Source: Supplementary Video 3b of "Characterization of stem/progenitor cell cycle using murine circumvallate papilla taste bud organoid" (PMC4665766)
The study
The authors culture three-dimensional organoids in Matrigel from the circumvallate papilla (taste tissue) of the mouse tongue, and use live confocal imaging of fluorescent reporter mice to study the cell cycle of their stem/progenitor cells.

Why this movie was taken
It follows the cell cycle reporter in an organoid at the early stage of culture (days 3-6). The organoid comes from a FUCCI2 transgenic mouse and is kept in its usual growth medium. Red nuclei (mCherry-hCdt1) are in G1 or G0, including resting or differentiated cells; green (mVenus-hGem) marks S/G2/M; both signals are absent around division, between M and G1. Single panel: a 2D view with the fluorescence over a grey transmitted-light image. Video 3a is the 3D version. z-stacks were taken every 40 min with a x20 objective; the printed clock runs from 0.00 to 62.67 h. Scale bar 50 µm. The blurred round grey objects nearby are not identified in the paper.

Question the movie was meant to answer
Where and when do the green and red signals appear in the organoid, and how do their numbers and the organoid's size and shape change over time, if at all?

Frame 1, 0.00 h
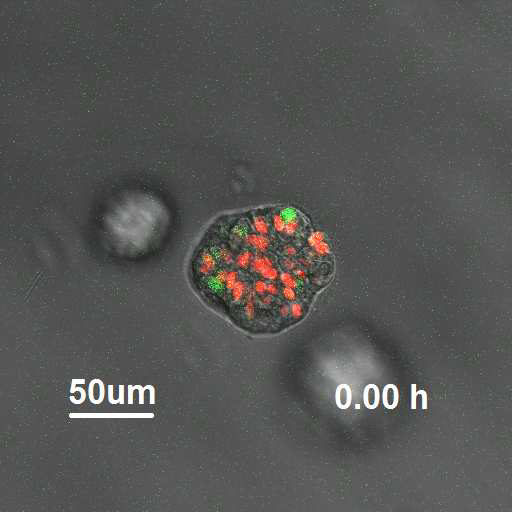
The organoid is a ball of epithelial cells grown in Matrigel from stem/progenitor cells of the circumvallate papilla, the tissue that in the mouse tongue continually replaces short-lived taste cells. Each cell reports its cycle phase through timed protein destruction. In FUCCI2 cells, mCherry-hCdt1 builds up in G1 or G0 and is degraded once S phase begins, when mVenus-hGem starts to accumulate; APC/C then removes mVenus-hGem from late mitosis. The movie asks which cells are cycling, where they sit, and whether their divisions enlarge the young organoid over days 3–6.

At the start the organoid is already multicellular, roughly 80–90 µm across, with a smooth, slightly lobed edge and no obvious lumen. Most labelled nuclei in this plane, about 25, carry mCherry-hCdt1 and fill the interior, with some at the margin. Only about five or six carry mVenus-hGem, and the brightest lie near the outer edge, so the S/G2/M cells may favour the Matrigel-facing layer. The plane understates how many cells are cycling: the 3D version (Video 3a) shows at least 25 hGem nuclei over the whole organoid, about a third of the labelled area. A few nuclei with mixed signal may be crossing from G1 into S, although overlapping cells could look the same. One frame cannot separate G1 cells about to re-enter the cycle from resting or differentiated ones, and unlabelled areas may hold early G1 or dim cells.

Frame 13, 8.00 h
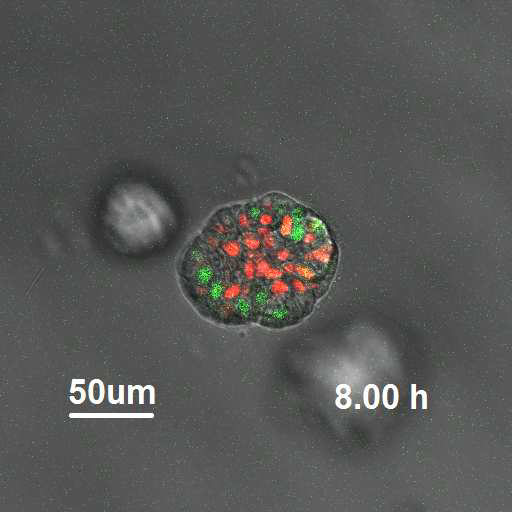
More outer-layer cells appear in S/G2/M in this plane, while the interior stays mostly in G1 or G0. Nuclei carrying mVenus-hGem rise from five or six to about ten, lying about 10–14 µm inside the Matrigel-facing edge, shallower than the hCdt1 nuclei. This strengthens the earlier hint of an outer proliferative zone. The lower rim, largely unlabelled at first, gains a row of these nuclei from about 5 h, partly as cells cross from G1 into S and hGem escapes APC/C destruction. Some of the rise must also come from cells moving into the plane, because in the 3D view (Video 3a) hGem holds about a third of the labelled area throughout.

The bright mVenus-hGem nucleus at the upper edge looks mixed at 0.67–1.33 h and is gone by 2 h. Mitotic exit should remove hGem before hCdt1 returns, so an hCdt1 nucleus sliding across it, or a shift in depth, explains this better than division.

Central mCherry-hCdt1 nuclei persist, so they may be resting or differentiating, though 8 h could also fit a long G1. The organoid widens only slightly, from about 87 to 94 µm, and a cleft forms along its lower edge, perhaps because the rim is growing unevenly.

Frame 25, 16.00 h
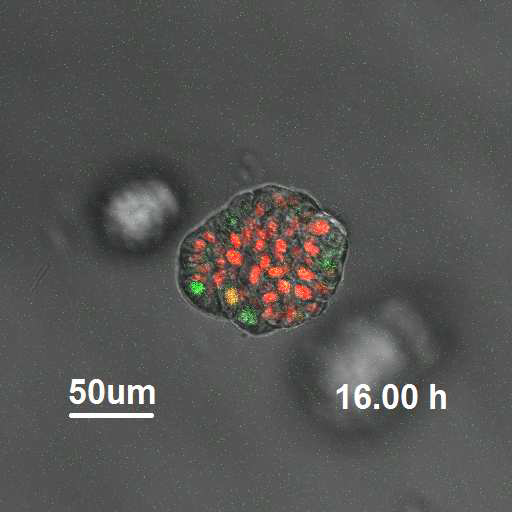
A wave of outer-layer cells appears to have finished S/G2/M, returning more of this plane to G1 or G0. Nuclei carrying mVenus-hGem fall from about ten to four or five, still near the margin, while mCherry-hCdt1 nuclei rise from about 25 to 35 or more. Most of the lower-rim hGem row fades by 12–13 h. A bright pair at the left rim vanishes between 9.33 and 10 h, and small hCdt1 nuclei dot that rim from about 11–12 h, then more of the lower rim by 14.67–16 h. This order fits hGem destruction in late mitosis followed by hCdt1 build-up in daughters, although no division is resolved. A short row of hGem nuclei at the upper edge (10–12 h) also dwindles.

Re-entry continues: near the lower-left margin, a nucleus carrying hCdt1 at 13.33 h gains hGem by 14.67 h and is strongly double-labelled at 16 h, as expected at the G1–S transition. In the whole organoid (Video 3a) the hGem share is lowest at about 12–14 h and is already recovering by 16 h, so this plane exaggerates the final low.

The organoid grows from about 94 × 80 to 100 × 89 µm, consistent with division adding cells. The lower lobe bulges beside the cleft, which broadens, so expansion is probably uneven.

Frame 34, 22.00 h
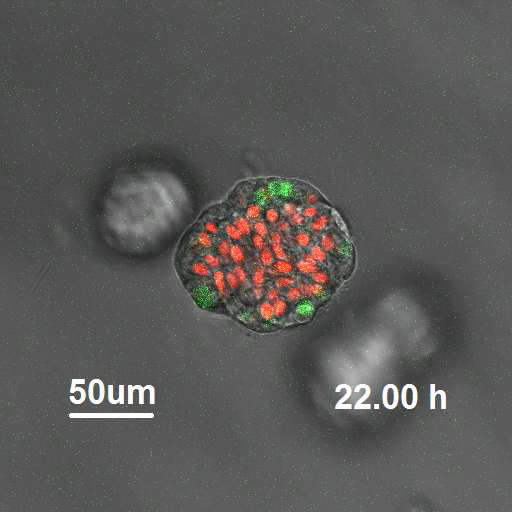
The outer layer starts a new round of S/G2/M while the interior stays in G1 or G0. Clear mVenus-hGem nuclei rise from about four to nine or so by 18.67–20 h, nearly all at the margin, and some then leave, so that about six remain with a few faint ones at 22 h. At the upper edge, a few neighbouring cells go from weak or mixed signal at 17–19 h to hGem alone by 20 h, so they probably enter S close together, perhaps as related cells.

The double-labelled lower-left nucleus loses mCherry-hCdt1 by 17.33 h, brightens in hGem until 20 h and is gone by 20.67 h. If it divided, its S/G2/M lasted only about 6 h, but a shift in depth is possible. Two cells show hGem becoming dimmer and broader, perhaps from nuclear envelope breakdown in mitosis: one on the right edge at 21.33 h, which is weak by 22 h, and one at the outer lower left at 22 h.

Central hCdt1 nuclei persist, strengthening the case for rest or differentiation. The organoid reaches about 107 × 92 µm, and the hGem-rich upper edge bulges, fitting locally uneven growth.

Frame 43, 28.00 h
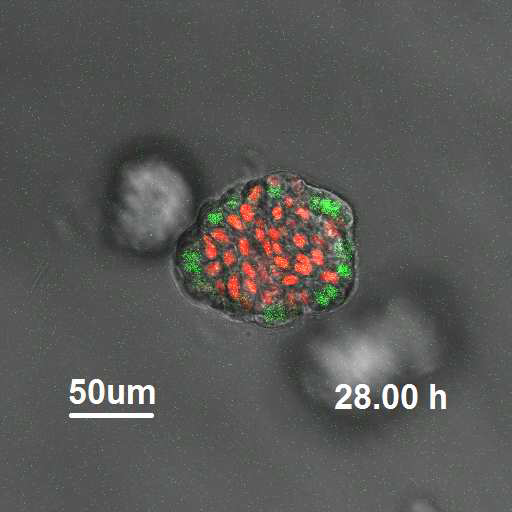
The outer layer first finishes its small round of S/G2/M, then a larger group of cells enters it. By 24 h the upper-edge mVenus-hGem pair has largely faded. The lower-left nucleus with broad, dim hGem is gone within 40 min, which fits mitotic exit better than slow fading. From 25.33 h, hGem nuclei reappear around the rim, reaching about ten or more at 28 h. Their scattered sites suggest many rim cells leave G1 within a few hours of each other, rather than one local clone.

At the upper-right margin a nucleus looks strongly double-labelled at 26 h only. Separate hGem and mCherry-hCdt1 nuclei lie side by side there at 24.67–25.33 h and hGem alone at 26.67 h, so overlap explains it better than a G1–S crossing. A right-edge nucleus brightens by 22.67 h and is gone by 23.33 h, too fast for hGem synthesis alone, so it may have rounded up or shifted in depth.

Interior cells mostly retain mCherry-hCdt1, again consistent with rest or differentiation. The organoid stays near 106 × 92 µm. The lower cleft smooths while one on the right opens and shallows, so its outline remodels without clear net growth.

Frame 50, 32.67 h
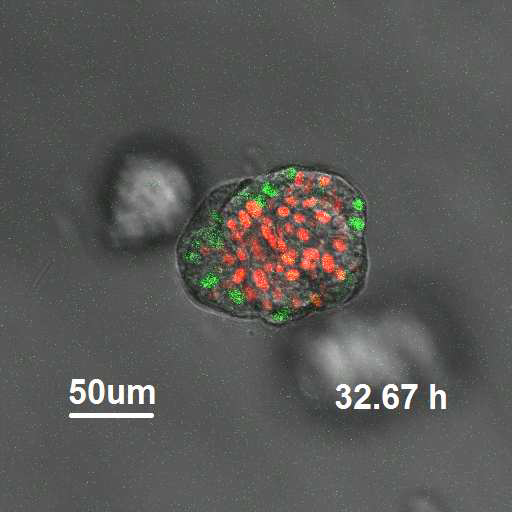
The rim keeps about ten to twelve cells in S/G2/M, but their membership turns over, so the outer layer is cycling asynchronously. Two nuclei that carried mCherry-hCdt1 at 28 h, one near the upper-left margin and one at the lower left, become double-labelled by 28.67 h. Only mVenus-hGem dominates there by about 30 and 31.33 h respectively, so these cells probably entered S, with hCdt1 degraded within about 1.5–3 h as hGem accumulated.

Exits run in parallel. At the upper right, hGem covers a broad, bright patch at 28.67–29.33 h and is gone by 30 h, while a compact neighbour at the edge stays bright until 30.67 h and then fades. The lower-right nucleus becomes dim at 30.67 h and is gone by 31.33 h. Nuclear envelope breakdown followed by hGem destruction fits both, though neighbours may add to the broad patch and I see no daughters. Two compact, bright hGem nuclei stand out at the right edge by 32.67 h, perhaps late in G2 or newly in focus.

The interior still retains mCherry-hCdt1; one central nucleus looks mixed, but overlap could explain it. The organoid reaches about 112 × 94 µm, a slight gain, and its right-hand cleft smooths out, perhaps as rim cells enlarge or rearrange.

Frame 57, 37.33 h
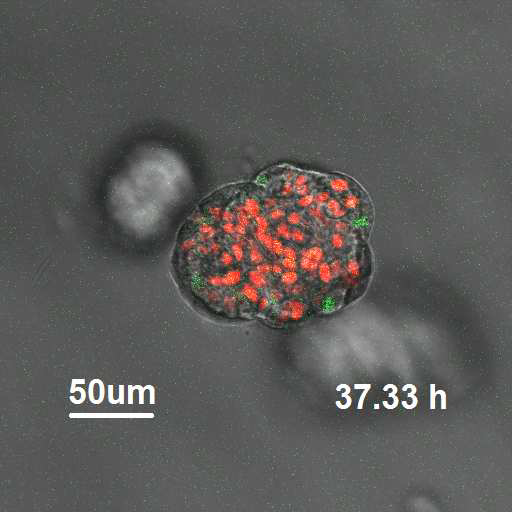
The wave of outer-layer cells that entered S/G2/M after 25 h now appears to leave it through division, returning much of the rim to G1. Clear mVenus-hGem nuclei fall from about eleven to four or five. Two lower-left nuclei turn broad and dim in succession, at 33.33 and 34 h, each vanishing within 40 min. The lower of the right-edge pair also becomes diffuse at 34 h. This fits nuclear envelope breakdown spreading hGem through the cell, then APC/C destroying it, although I resolve no daughters.

Small mCherry-hCdt1 nuclei appear along the formerly hGem-rich left rim from 34.67 h and multiply by 37.33 h, probably newborn G1 cells. Entry into S continues: a double-labelled lower-right nucleus becomes hGem-only by about 34.67 h and stays bright.

The interior keeps hCdt1. The organoid reaches about 119 × 96 µm, and clefts reopen on the right and deepen at the top, so growth remains uneven.

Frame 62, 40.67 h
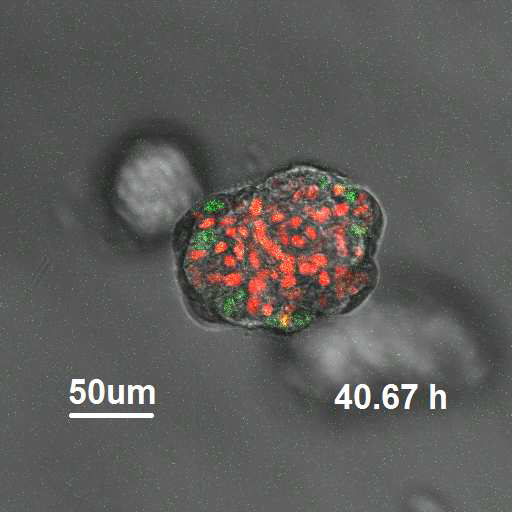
The outer layer starts another round of S/G2/M soon after the last wave left it: clear mVenus-hGem nuclei rise from four or five to about nine, again almost all at the rim. At the bottom margin, a cell carrying mCherry-hCdt1 becomes double-labelled by about 39.33–40 h, as expected at G1–S. Two left-edge hGem nuclei brighten within 1–2 h, perhaps partly by moving into focus.

Exits continue in parallel. The right-edge hGem nucleus moves along the rim toward the top, is compact and very bright at 39.33 h and is gone from that site by 40 h; this fits mitosis, although I see no daughters and a depth shift is possible. One left-edge nucleus and one at the bottom turn broad and dim at 40.67 h, perhaps as their nuclear envelopes break down.

The central curved row of hCdt1 nuclei persists, consistent with rest or differentiation. The organoid lengthens to about 125 × 98 µm, and its top cleft shallows while the right one remains, so growth and remodelling continue together.

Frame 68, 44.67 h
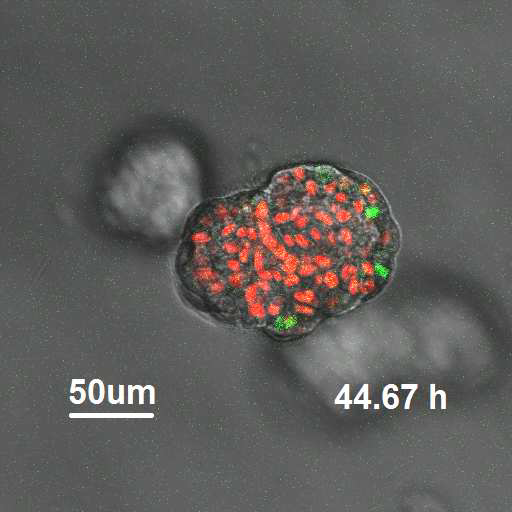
Outer-layer cells on the left appear to finish S/G2/M while those on the right move through it, so cycling stays at the rim but shifts between regions. Clear mVenus-hGem nuclei fall from about nine to four or so, plus a faint one at the top. The left-edge and bottom nuclei suspected of nuclear envelope breakdown both vanish by 41.33 h, supporting that reading. The upper-left nucleus is compact and bright at 41.33 h and gone at 42 h, and the lower-left signal fades by 44 h. That area is now almost unlabelled, as expected between M and G1, but I see no daughters and depth shifts remain possible.

Two right-edge nuclei become compact and bright by 44.67 h, perhaps nearing mitosis. The double-labelled bottom nucleus takes about 4–5 h to become mostly hGem, slower than earlier G1–S transitions, unless neighbours overlap. An upper-right mCherry-hCdt1 nucleus turns mixed at 43.33 h, probably starting S.

Interior cells keep hCdt1. The organoid reaches about 131 × 103 µm; its right cleft smooths as the top one deepens.

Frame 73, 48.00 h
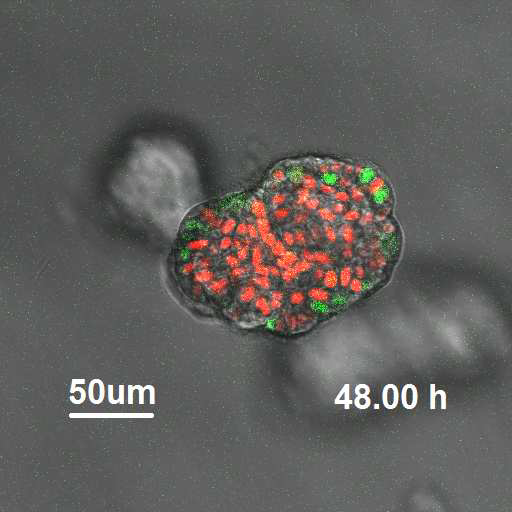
A new wave of outer-layer cells enters S/G2/M all around the rim while earlier ones leave it, so clear mVenus-hGem nuclei rise from about four to about ten, plus a few faint ones. At the lower-right margin, an mCherry-hCdt1 nucleus turns double-labelled at 45.33–46 h and is mostly hGem by 46.67–47.33 h, again a G1–S transition of about 2 h. Several upper-right cells gain hGem close together, and the left rim regains weak signal from about 47 h, so that region is cycling again.

Exits continue: the upper right-edge nucleus broadens at 45.33 h and is gone by 46 h, supporting the suspected mitosis. The lower one, joined by a neighbour, stays bright until 47.33 h; by 48 h only diffuse signal remains there, perhaps from nuclear envelope breakdown. The bottom hGem pair vanishes by 46 h, and dim hCdt1 nuclei then occupy that lobe, probably early-G1 daughters, though I resolve no divisions.

The interior keeps hCdt1. The organoid reaches about 136 × 107 µm, and its right cleft reopens as the upper-right rim bulges.

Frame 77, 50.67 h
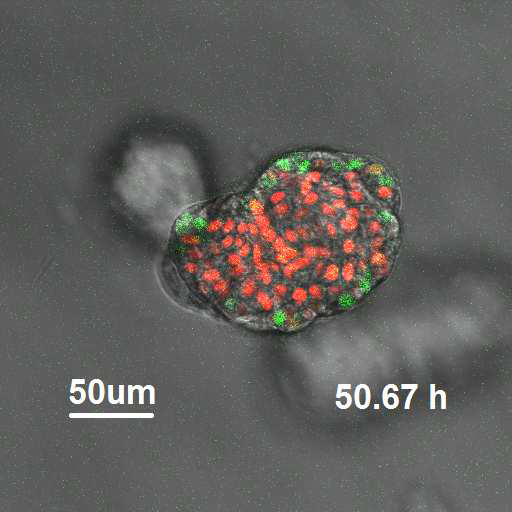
S/G2/M nuclei come to line the upper lobe, some of them newly crossing from G1, while other rim cells divide. Three or four mVenus-hGem nuclei already lay along this edge at 48 h among mCherry-hCdt1 ones. Double-labelled nuclei appear between them by 48.67–49.33 h, and by 50.67 h hGem nuclei occupy most of the edge, with one still mixed. Entry here therefore looks staggered rather than simultaneous, and I cannot tell whether shared ancestry or a local growth cue brings these cells close in time. Overall, clear hGem nuclei rise slightly, to about eleven or twelve.

One upper-right nucleus gives the best mitotic sequence so far: hGem is compact and bright at 49.33 h, spreads over about one and a half times the area and dims at 50 h, and is gone by 50.67 h. The signal spreads and goes in the 3D view too (Video 3a), so it did not simply leave the plane. Nuclear envelope breakdown followed by APC/C-driven destruction would explain this, although I see no daughters. The diffuse right-edge signal at 48 h also vanishes within 40 min, supporting the earlier reading.

The interior, including its curved central row, keeps hCdt1. The organoid's size barely changes as its upper lobe bulges slightly.

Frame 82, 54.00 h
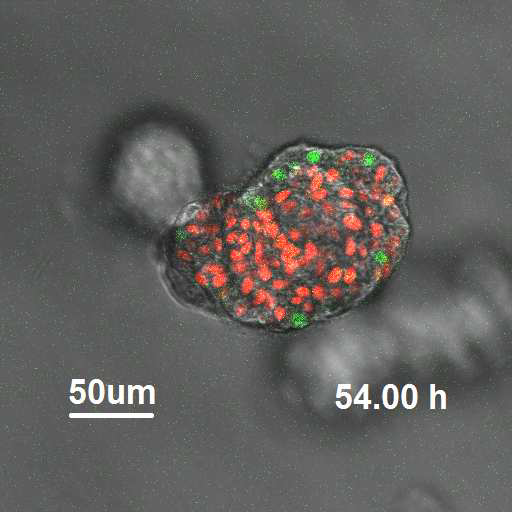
The rim's large S/G2/M cohort breaks up mainly through apparent mitotic exit: clear mVenus-hGem nuclei fall from about twelve to six or seven. The right-edge nucleus broadens at 52 h and is gone by 52.67 h, and one in the upper lobe does the same. The left pair reduces to one diffuse signal at 51.33 h and then disappears. mCherry-hCdt1 nuclei appear near the left and upper sites, perhaps as G1 daughters, though I resolve no divisions. Some upper-lobe nuclei lose hGem within 3 h, as expected if they entered S earlier than their neighbours.

S-phase entry continues: mixed nuclei at the bottom and right edge become hGem-dominant by about 52 h, and one beside the top cleft by 54 h.

Most of the interior keeps hCdt1, but a pale area inside the upper lobe is losing labelled nuclei: they covered about two thirds of it up to 45 h, and less than half by 54 h, while the rest of the interior hardly changes. Cells there may be moving apart around a small cavity or a differentiating core, or shifting in depth. The upper lobe pushes outward, and the organoid reaches about 150 × 112 µm.

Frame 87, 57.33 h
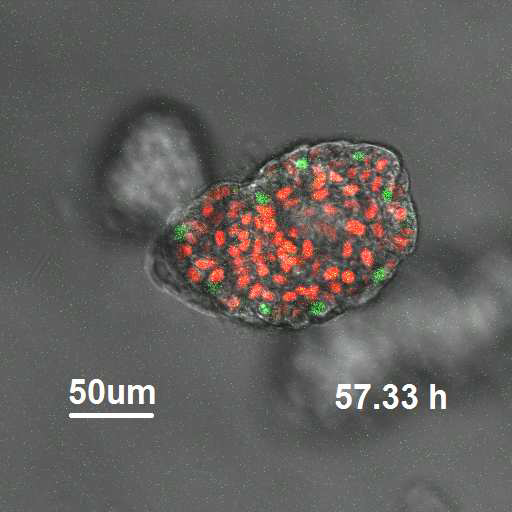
The rim swaps one set of S/G2/M cells for another while the interior stays in G1 or G0; clear mVenus-hGem nuclei rise from six or seven to about nine. At the upper edge, a compact hGem nucleus broadens at 54.67 h and is gone by 55.33 h, again suggesting mitosis. The bottom one dims more slowly, vanishing by 56 h, and a bright upper-left one disappears after 56.67 h. I resolve no daughters, and depth shifts remain possible.

Replacement cells enter S. A right-edge nucleus is strongly double-labelled at 54.67 h and nearly hGem-only by 56 h; another at the lower right follows by 56.67 h. Two bottom nuclei gain hGem over 1–2 h.

The hGem signal beside the top cleft was broad at 54 h but becomes compact and persists, so breadth alone does not prove nuclear envelope breakdown.

The organoid elongates to about 155 × 109 µm as its left end extends and the top cleft shallows, fitting continued rim growth with remodelling.

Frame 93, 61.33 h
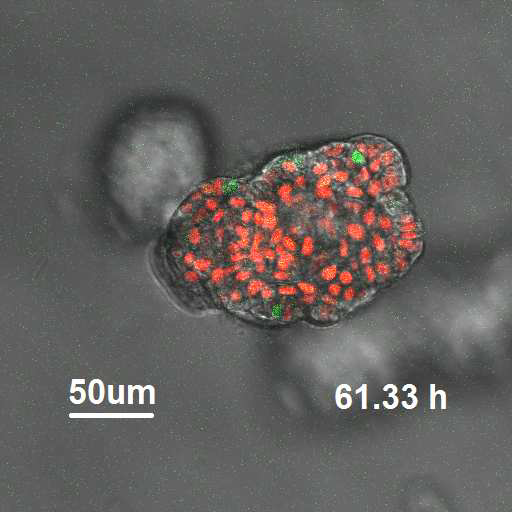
Most of the rim's S/G2/M cohort appears to leave through mitosis with few replacements: clear mVenus-hGem nuclei fall from about nine to three. The nucleus beside the top cleft stays compact until 58.67 h, broadens at 59.33 h and is gone by 60 h, about 5–6 h after becoming hGem-dominant; its upper-edge neighbour follows the same course. On the right edge, bright hGem spreads at 60.67 h and disappears by 61.33 h, leaving a rounded, unlabelled profile. That fits the signal gap between M and G1. The 3D view (Video 3a) loses the cleft and right-edge signals over the same frames, so neither simply left the plane, though I resolve no daughters.

The surviving upper-right nucleus becomes brighter and more compact, perhaps approaching mitosis. Left of the top cleft, hGem strengthens from 58 h, probably as a cell enters S. The interior keeps mCherry-hCdt1, except for the pale, nucleus-poor area in the upper lobe, which thins further.

The organoid reaches about 160 × 114 µm, and a new right cleft makes it more lobed. The crescent outside the nucleus-filled mass at its lower-left end, outlined since about 39 h, is unlabelled here, but labelled nuclei extend into that end in the 3D view. It is probably organoid tissue outside this plane, so the elongation there does include cells.

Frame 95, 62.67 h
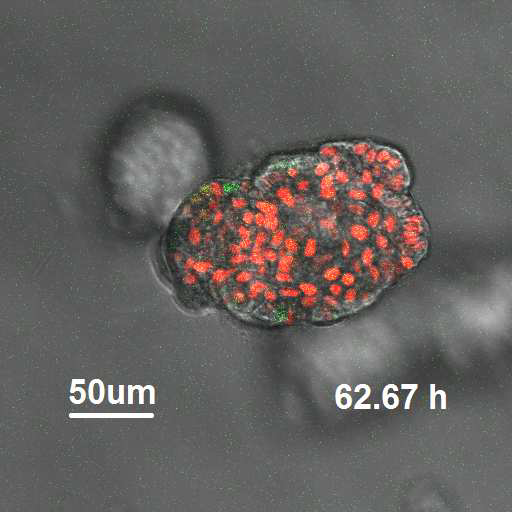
The rim ends in a lull: its last bright cells leave S/G2/M while a few others approach S. The upper-right nucleus completes the expected sequence, with mVenus-hGem compact at 61.33 h, spread and dim at 62 h, and gone by 62.67 h, which fits mitosis. In the rounded, unlabelled profile at the right cleft, faint, narrow mCherry-hCdt1 nuclei appear by 62.67 h. They may be early-G1 daughters, supporting the earlier mitotic reading, though I still cannot trace a division and neighbours could have moved in.

The bottom hGem signal broadens and dims, perhaps beginning mitosis. The nucleus left of the top cleft stays in S/G2/M, while double-labelled nuclei beside it on the upper-left rim are probably crossing G1–S.

Over the movie, hCdt1 nuclei in this plane rise from about 25 to roughly 80–90, while hGem nuclei fluctuate without a lasting increase. The pale area inside the upper lobe is now only about a third covered by labelled nuclei. The organoid ends lobed, about 164 × 109 µm including the crescent, consistent with rim proliferation enlarging a G1/G0-rich interior.

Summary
A mouse circumvallate papilla organoid grows mainly because cells in its Matrigel-facing layer keep cycling around an interior that stays in G1 or G0. At 0 h it is about 87 × 80 µm, with roughly 25 mCherry-hCdt1 nuclei and five or six mVenus-hGem nuclei in the plane. Rim cells enter S as hGem accumulates and hCdt1 is degraded, giving double-labelled nuclei that usually resolve within 2–3 h. Many later lose hGem abruptly, sometimes after it spreads (49.33–50.67, 58.67–61.33 h), as expected when the nuclear envelope breaks down and APC/C destroys the reporter. hCdt1 nuclei then appear at some of these sites, as at 34.67–37.33 h, although no daughters can be traced.

This activity rises and falls. Clear hGem nuclei peak near 5–9, 18–20, 27–33 and 48–51 h, with smaller rises near 41 and 57 h, and fall to about three by 61.33 h. hCdt1 nuclei reach about 80–90. Clefts open and close as growth shifts around the rim, leaving a lobed body of about 164 × 109 µm.

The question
The movie answers this partly. Location is clear: hGem nuclei lie almost entirely at the rim, typically within about 10 µm of the edge, and hCdt1 nuclei fill the interior and much of the rim (28.00, 40.67 and 54.00 h). This view is a thin section: the 3D version (Video 3a) shows many more hGem nuclei, including over the centre, as expected for cells covering the top and bottom. hCdt1 nuclei roughly triple in the plane, while hGem nuclei fluctuate without lasting increase (0.00, 28.00, 54.00 and 62.67 h). The cross-section grows about 2.7-fold; the organoid nearly doubles in length, widens less and becomes lobed. Exact counts, individual divisions and whether interior cells rest, differentiate or have a long G1 remain unresolved. In other lingual epithelial organoids, Ki67-positive cells also sit at the outer periphery around a keratinised centre, and differentiating cells are thought to move inward (PMC4783902).

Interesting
The cycling fraction declines over the last 30 h. In the 3D view hGem takes up about a third of the labelled area during the first 9 h and again at 28–33 h, about a fifth at 50 h and under a tenth at the end; in the plane it falls to fewer than one labelled nucleus in twenty. G1 may be lengthening, or cells leaving the cycle. I am fairly sure of the decline, which successive peaks share, but not its cause; interior cells piling up in the projection could exaggerate it. EdU pulses and Ki67 staining would test it.

The hGem peaks recur about every 8–12 h, unevenly. That could mean partly synchronous rim cycles, but counts are small and I am unsure. Single-cell tracking in several organoids could separate synchrony from chance.

A pale area inside the upper lobe loses labelled nuclei from about 48 h, from two thirds covered to about one third at 62.67 h. Beside it, a curved row of hCdt1 nuclei, clear at 40.67–54 h, merges into a looser cluster. The pale area could be a young cavity or a keratinising core; the thinning is measured, its identity is a guess. Keratin, taste-cell and apical markers, plus lineage tracing from the rim, would test it.

